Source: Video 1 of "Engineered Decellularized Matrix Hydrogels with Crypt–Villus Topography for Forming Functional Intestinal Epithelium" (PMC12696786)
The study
The authors make hydrogels from decellularized bovine small intestine submucosa modified with norbornene (dSIS-NB), crosslinked by light with a four-arm PEG-thiol. They culture human intestinal cell lines on flat gels and on gels moulded with crypt and villus shapes, and compare these with other substrates such as Matrigel.

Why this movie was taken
It is part of the first tests of the material, on a thick (about 1.15 mm), flat dSIS-NB gel without crypts or villi. Caco-2 cells (human intestinal epithelial line) are cultured alone, with no drug treatment; the stated seeding density is 100,000 cells per square cm. The images are label-free, greyscale and transmitted-light in appearance, with no fluorescent marker; the methods give an automated CELLCYTE X microscope with a 4x objective. Single panel, same position throughout. Images were taken every 3 h, starting 3 h after seeding; the printed clock (read as hours:minutes) runs from 03:00 to 294:00. Scale bar 100 µm. The paper does not identify the curved rod-like object or the faint ring in the first frame.

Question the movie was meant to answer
How do the shape, arrangement and surface coverage of Caco-2 cells on this flat gel change, if at all, over the recording?

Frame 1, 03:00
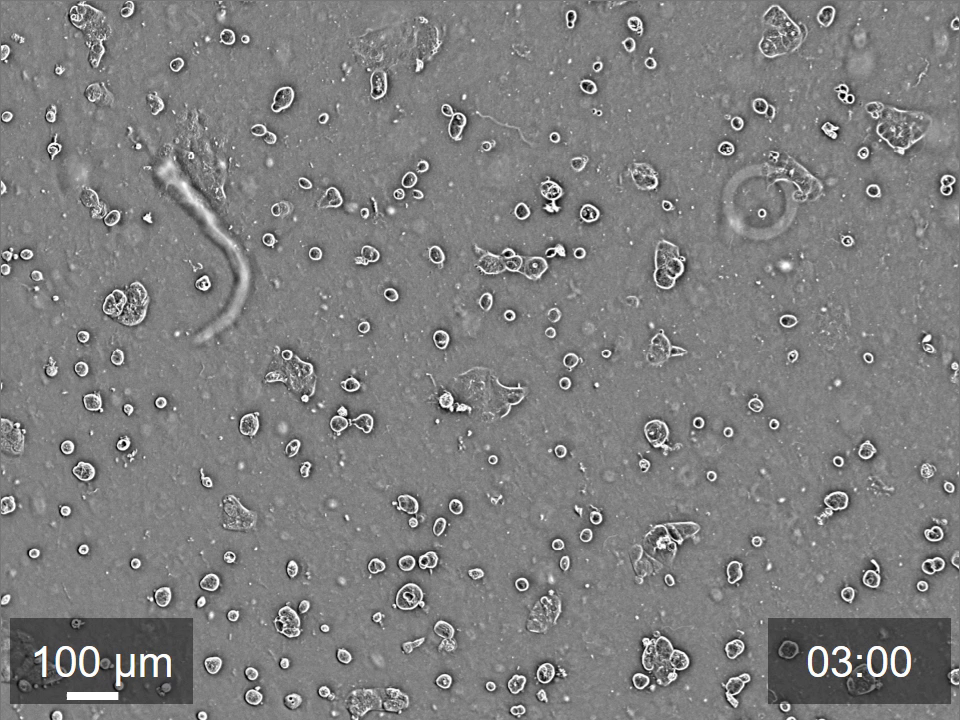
Caco-2 cells are colon-carcinoma epithelial cells that, in other cultures, attach to matrix through integrins, flatten, divide into islands held together by E-cadherin junctions, and at confluence polarise into an enterocyte-like monolayer. Here their substrate is a flat gel of decellularized intestinal submucosa, whose collagen-rich matrix probably supplies adhesion sites. The network is fixed by thiol-norbornene crosslinks, so the experiment asks whether this surface supports attachment, spreading and growth into a continuous sheet, without crypt or villus shape to guide the cells.

At 3 h the population is at an early, uneven stage of adhesion. Most cells are still single and compact, with smooth rounded outlines, as expected when cortical tension still outweighs adhesion. A minority have already spread: small groups lie flattened with thin, irregular margins, and some rounded cells touch in twos and threes. These groups may have been seeded as incompletely dissociated clumps, since 3 h is too short for division to build them. Most of the gel is bare, and the few hundred cells at most are far fewer than the roughly 2,600 the nominal density predicts for this field, perhaps through uneven settling or poor early attachment. Rounded cells could also be dying; one label-free frame cannot tell.

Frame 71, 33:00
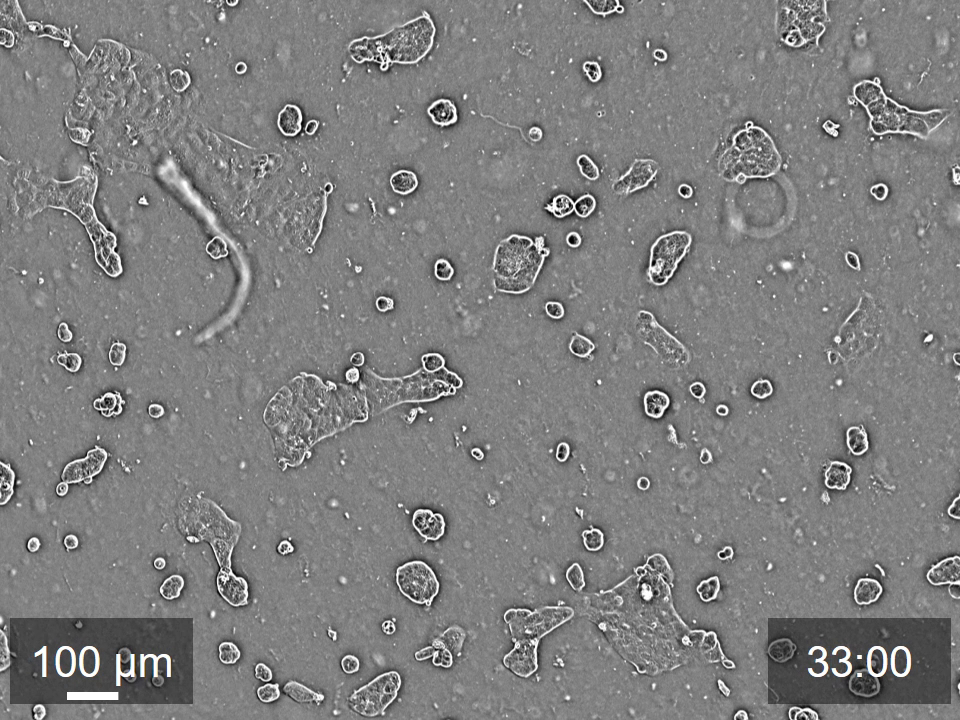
The Caco-2 cells are shifting from scattered singles to cohesive islands, so the gel supports attachment and migration. A loose chain of three or so cells near the centre draws together into one smooth-edged island by about 12 h, consistent with E-cadherin junctions and contractile actomyosin at the rim pulling neighbours together. Islands then move and fuse: the spread group just below it stretches toward its left-hand neighbour and joins it between 27 and 33 h. The flattest patch, beside the rod-like object, expands most, mainly after 18 h. That gain is probably mostly spreading and merging, since Caco-2 typically double in a day or more.

Isolated round cells are fewer, some probably absorbed into islands and others perhaps lost by detachment. Several compact cells have become larger, lobed clusters, through division or aggregation, which argues against most of the round cells having been dying. Many still have not flattened, suggesting cell–cell cohesion rivals adhesion to the gel, and most of the surface stays bare.

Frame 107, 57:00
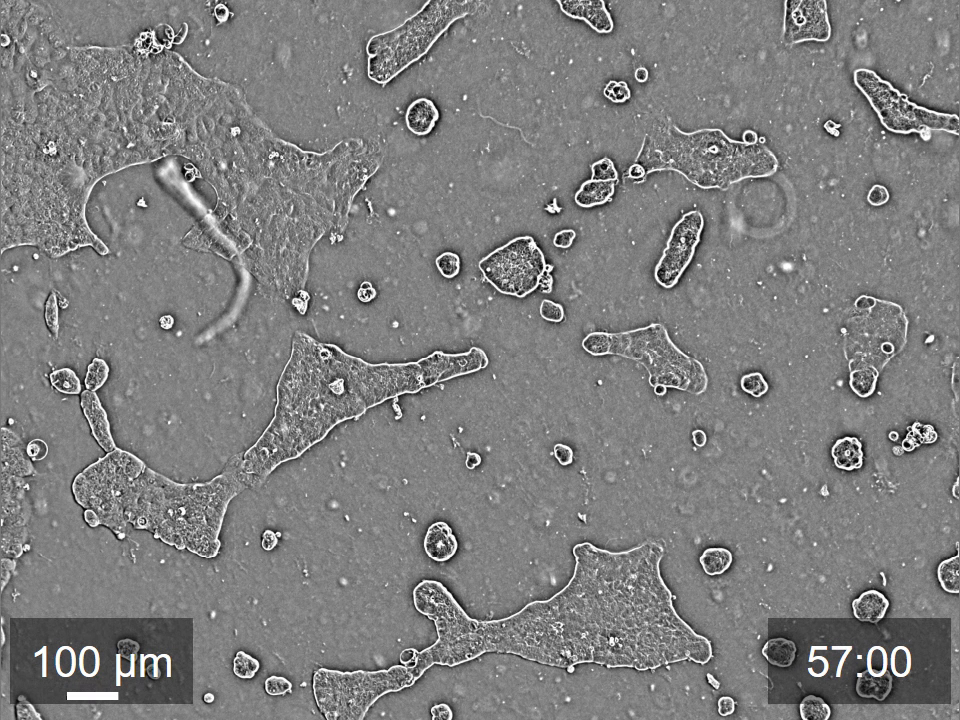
The Caco-2 cells are now building sheets mainly by fusing islands, which bridge gaps well before their edges broadly meet. Below centre, a neighbouring group sends a narrow arm to the large flat island by about 45 h; by 57 h they form one continuous body. The mid-left island joins the group below it between 48 and 57 h, a stretch with no recorded images, so how these two met was not seen. Smooth, concave margins and thin necks suggest E-cadherin-linked actomyosin pulling between adhesive corners, as in other epithelia. The patch beside the rod has merged with its left-hand neighbour and advanced outward. The larger islands look more finely packed and have gained more area than visible mergers seem to supply, so division probably contributes, along with spreading and cells entering from outside the field.

A compact cluster right of centre joins a flat neighbour after 45 h, showing that contact can recruit unspread cells. Others remain rounded, and some bubbly clusters may be dying or shedding cells. Most of the gel is still bare.

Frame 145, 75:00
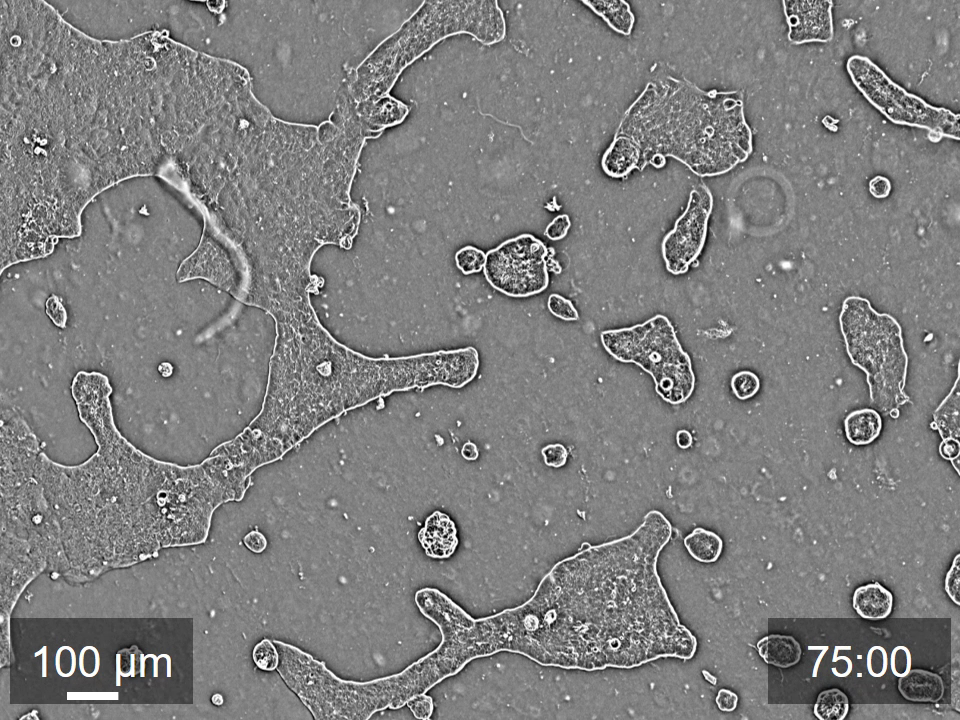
The Caco-2 islands are linking into a connected network, and fusion still accounts for the biggest gains. The large sheet beside the rod joins the triangular island below it between about 60 and 63 h, and that island's left-hand neighbour meets the sheet entering at the left edge by about 66 h. The upper sheet's pointed tip meets the elongated island at the top by about 66 h, catching a rounded cluster at the junction, and the neck then widens. Such necks probably form when protruding edge cells make E-cadherin contact, then broaden as neighbours flow in. The result is a continuous body curving around a bare bay.

Tension appears to remodel shape too: the lowest island loses one adhesive corner by about 63 h and its edge smooths, while its far arm advances. Right of centre, a compact pair joins a flat island, but the central cluster rounds up rather than spreading, as if cohesion and contractility outweigh its grip. Expansion thus remains uneven, and much of the gel is bare.

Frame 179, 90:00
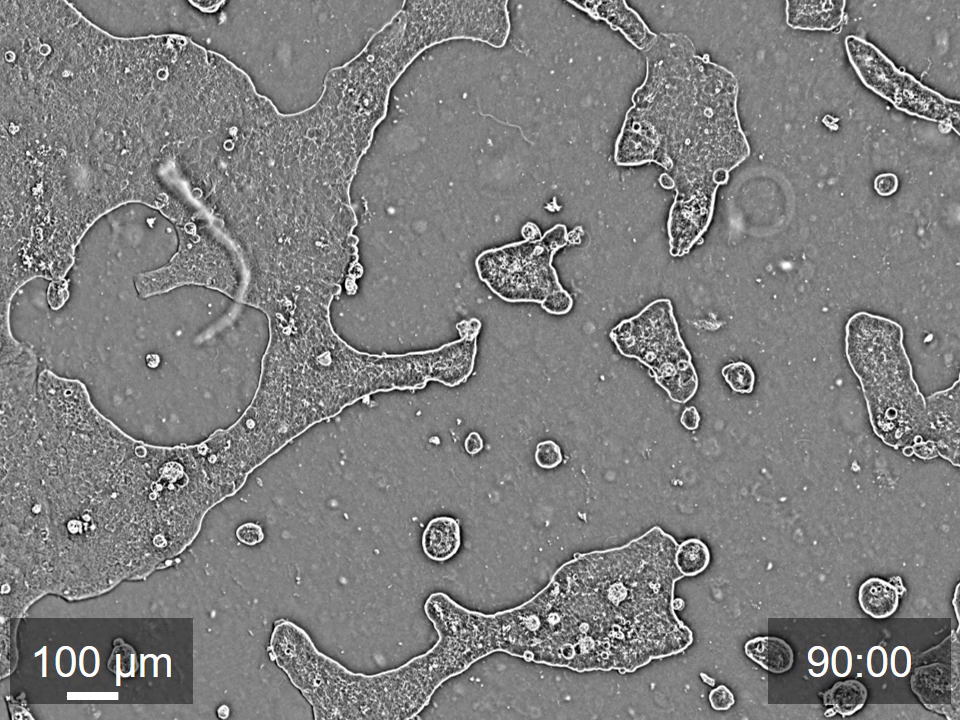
The Caco-2 sheet closes around the bay: its upper and lower arms meet near the left of the field between about 84 and 90 h, leaving a bare hole enclosed by cells. The rest of the rim advances only a little, so fusion again adds more than steady edge migration. Notches along the outer margin fill while the long right-hand arm hardly extends, as expected if rim tension favours smooth edges. The upper island fuses too: an elongated compact body docks on it at about 78 h and becomes its pointed tip by 87 h, and a thin front on its far side reaches the body at the top edge by 90 h.

Contact with an island does not guarantee spreading. The compact cluster below the right-hand island touches by about 78 h, is absorbed by 84 h, and the island then joins its neighbour at the field edge by 87 h. The cluster beside the lowest island also touches by 78 h yet stays round, perhaps because its junctions are still weak. The central cluster, rounded at 75 h, becomes angular and merges with satellites, so rounding is reversible.

More round bodies sit on the islands; these could be mitotic, extruded or dying cells.

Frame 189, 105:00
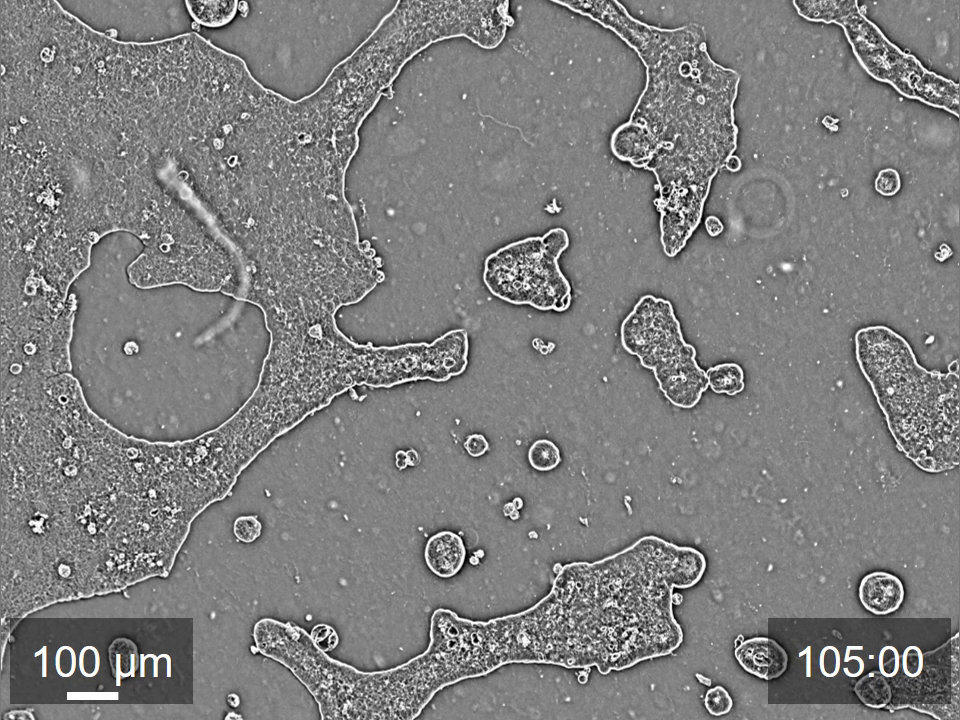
The Caco-2 sheet is closing its enclosed gap unevenly, by about a fifth of its area. The protruding margin on the gap's left side nearly cuts off a small pocket by 93 h, and cells have filled that pocket by 102 h, after nine hours without images. The upper rim also advances and the inner tongue broadens, but the right and lower rims barely move. A uniformly contracting actomyosin ring would draw in all sides, so local crawling and bridging probably dominate, helped by crowding behind the edge.

Fusion continues elsewhere. The round cluster that kept its outline against the lowest island has opened into it by 102 h, leaving a rounded lobe, so its integration was delayed rather than blocked. The small island right of centre takes in a satellite by 93 h, rounds off its corners and touches another cluster by 105 h.

Between 102 and 105 h loose bodies are rearranged: satellites leave the central island and the right-hand arm's tip, while new small bodies land on bare gel and beside islands. This sudden exchange suggests brief fluid flow moving shed or weakly attached cells. Tension still competes with spreading, as the central island becomes more compact and the right-hand arm shortens slightly. One corner of the upper island bulges into a round lobe, perhaps by heaping up or fluid accumulation.

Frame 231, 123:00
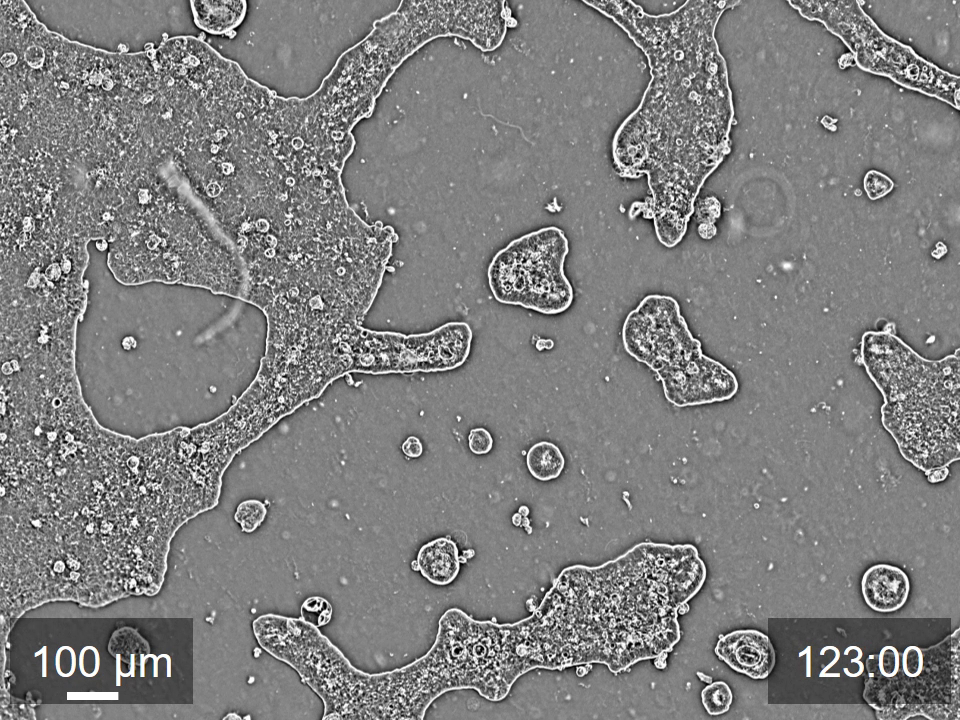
The Caco-2 sheet gains little ground now, with net coverage rising by under 1% of the field in 18 h, and the cells mostly reshape what they already hold. Around the enclosed gap, the inner tongue spreads toward the left rim, which edges inward to meet it, narrowing the upper inlet to a slit; the right rim barely moves, so closure still looks local rather than ring-like. On the outer margin, cells fill the notch above the right-hand arm while its tip stays put, consistent with rim tension, since purse-string movement prevails at concave edges in other epithelia (PMC12527913).

Smaller islands round off as recent fusions mature. The one right of centre fully incorporates its satellite, and the central island fills its notch. The upper island reaches the top edge of the field by about 114 h but loses its right corner. Its side lobe blends inward with the island from about 114 h yet keeps a bulging, taut outer edge, so cells may be mixing while still heaped up or lifted by fluid. Rounded bodies collect beside this island's tip. The right-edge island becomes angular and loses area, suggesting partial retraction.

Rounded bodies on the sheet become more conspicuous after 111 h, perhaps dividing or shed cells, though focus may contribute.

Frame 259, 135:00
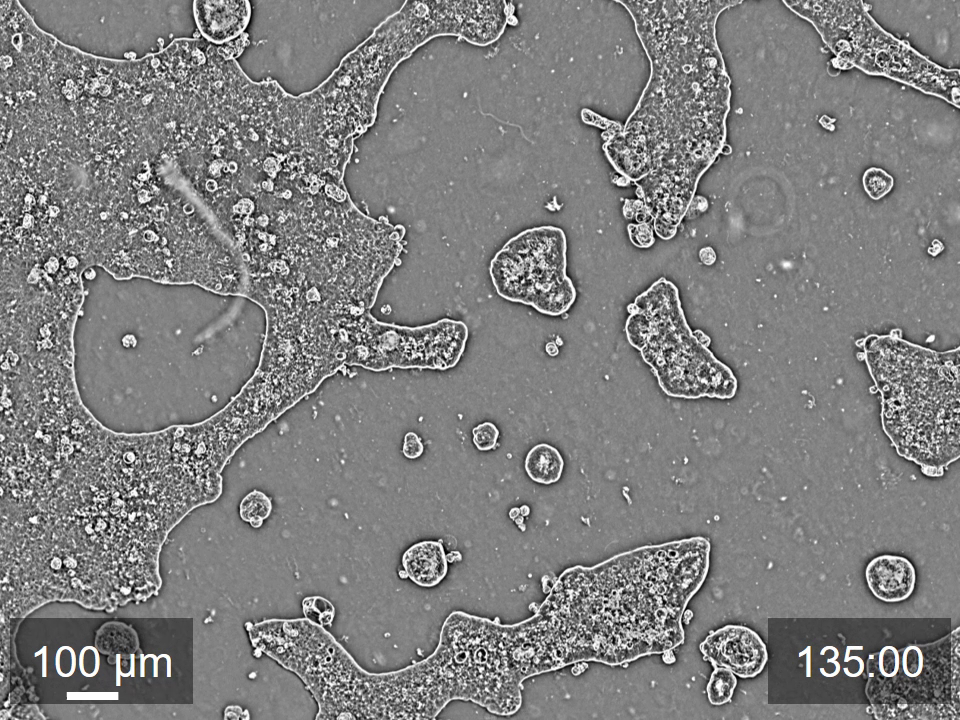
The Caco-2 sheet makes little net gain: cells close narrow gaps while exposed corners rearrange. The inner tongue meets the left rim and fills the slit at the top of the enclosed hole, leaving the hole smoother while its lower and right rims barely move. Closure thus still favours short bridges between nearby edges, perhaps with rim tension rounding what remains.

The upper island changes fastest. Its side lobe stays smooth and bulging until 129 h, then by 132 h is ragged and bubbly with a stiff-looking projection. Sudden loss of a taut edge suggests local junction failure, shedding of piled-up cells or collapse of a fluid pocket; loose bodies lodging there could look similar, since more of them also gather around the island's tip. By 129 h one of the rounded bodies resting beside that tip has moved off onto bare gel, so these are only weakly held.

The lowest island's blunt end draws into a sharp corner and the island right of centre narrows, probably as contractile edges pull between remaining adhesions. Rounded bodies persist on the sheet, so turnover may offset division.

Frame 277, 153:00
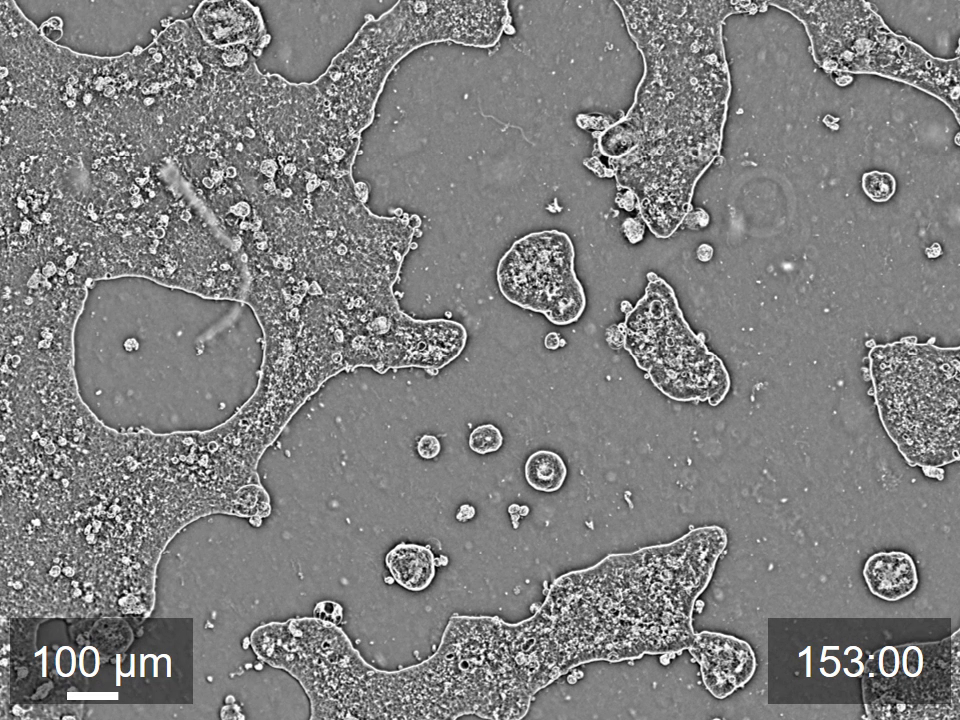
The Caco-2 cells resume joining clusters into islands, and the sheet also starts gaining ground again, from about 47 to 51% of the field. Docked clusters only transfer area already held, so most of this gain comes from cells filling concave outer margins, above and below the right-hand arm, while the arm's tip holds and the enclosed hole hardly shrinks. That pattern fits rim tension and easy bridging at concave edges. By 147 h, after nine hours without images, the main sheet's lower margin has reached the round cluster beside it, which stays lumpy at the new tip, as if its cells mix slowly. Near the lowest island, two compact clusters have rounded into one by 147 h and join its corner by 150 h, consistent with cohesion rounding them before docking. At the top edge, the upper island links with its right-hand neighbour by about 150 h.

The central island smooths too. The lowest island's sharp corner blunts, so that shape was temporary. The upper island's ragged side becomes a smooth, domed lobe by 147 h, suggesting the edge resealed around piled cells or fluid; the projecting debris-like cells remain. Isolated clusters stay compact, apparently still favouring one another over the gel.

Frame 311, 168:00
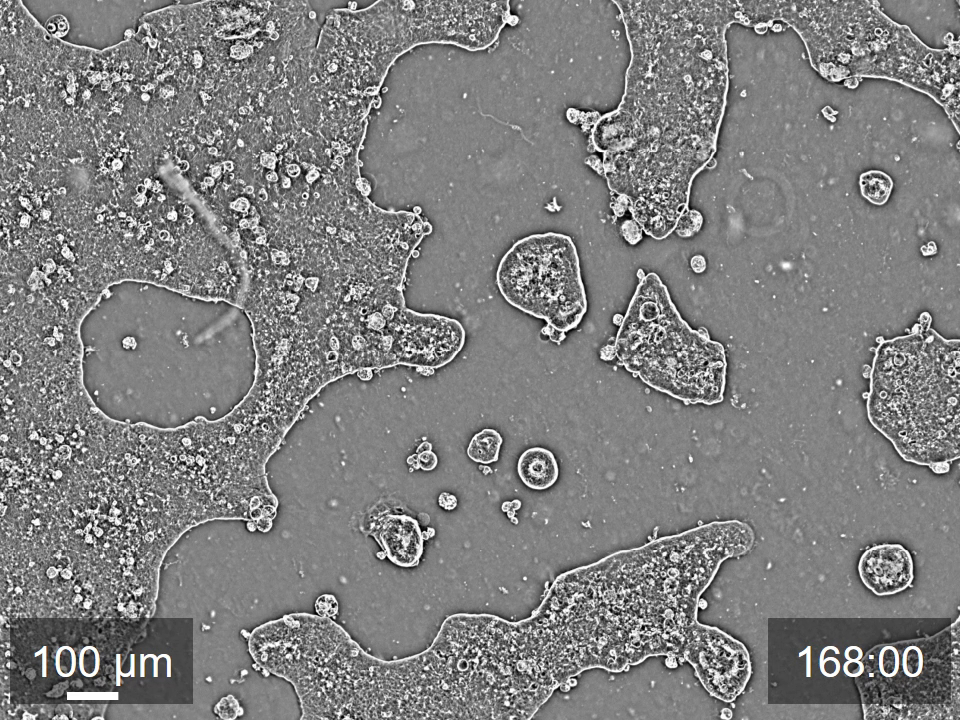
The Caco-2 cells keep remodelling edges, but the main sheet now gains ground steadily. Along its top, cells progressively fill the notch beside the large rounded cluster, leaving a thin slit by 168 h, and the cluster loses its outline as it merges into the sheet. The enclosed hole, stable for the previous day, loses nearly a fifth of its area from all sides, including the right rim that had barely moved. A ring-like cable or crowding behind the rim may now add to local bridging.

One isolated compact cluster changes state: from about 162 h a thin, ragged fringe extends from one side and is clear by 165 h. This is probably spreading cells finally gripping the gel, though leakage from a damaged cluster could look similar. A small nearby body, single at 153 h, becomes about three round bodies by 159-162 h, perhaps through division or apoptotic fragmentation.

The lowest island's arm lengthens, while the island right of centre widens into a triangle and the right-edge island rounds off, so adhesion and tension still compete locally. The upper island's dome keeps its sharp rim, so whatever lifts it persists.

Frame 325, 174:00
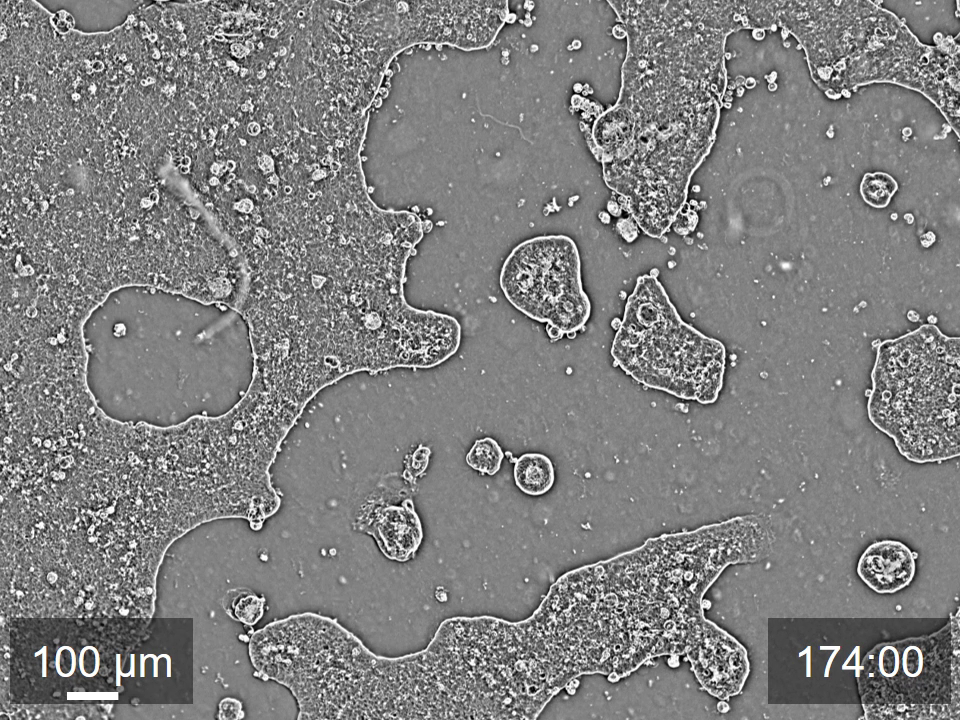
The Caco-2 sheet sheds much of its loose load between 171 and 174 h. Many rounded bodies disappear from its surface, small bodies scatter over the bare gel, and several isolated clusters vanish or shift while island outlines hold. Such abrupt, field-wide redistribution suggests fluid flow, perhaps a medium change, rather than migration. It implies that many of these bodies were extruded or dying cells only weakly held, since mitotic epithelial cells normally stay tethered to their neighbours; the sheet itself grips the gel firmly. The round cluster beside the lowest island leaves its place, and a similar one appears at that island's corner, probably the same cluster displaced.

The lowest island's right arm advances differently: by 171 h its smooth, taut tip becomes a thin, diffuse front, then extends further. This resembles lamellipodial spreading and makes spreading likelier than leakage for the isolated cluster's persistent fringe. The enclosed hole narrows slightly, and the slit at the sheet's top has closed.

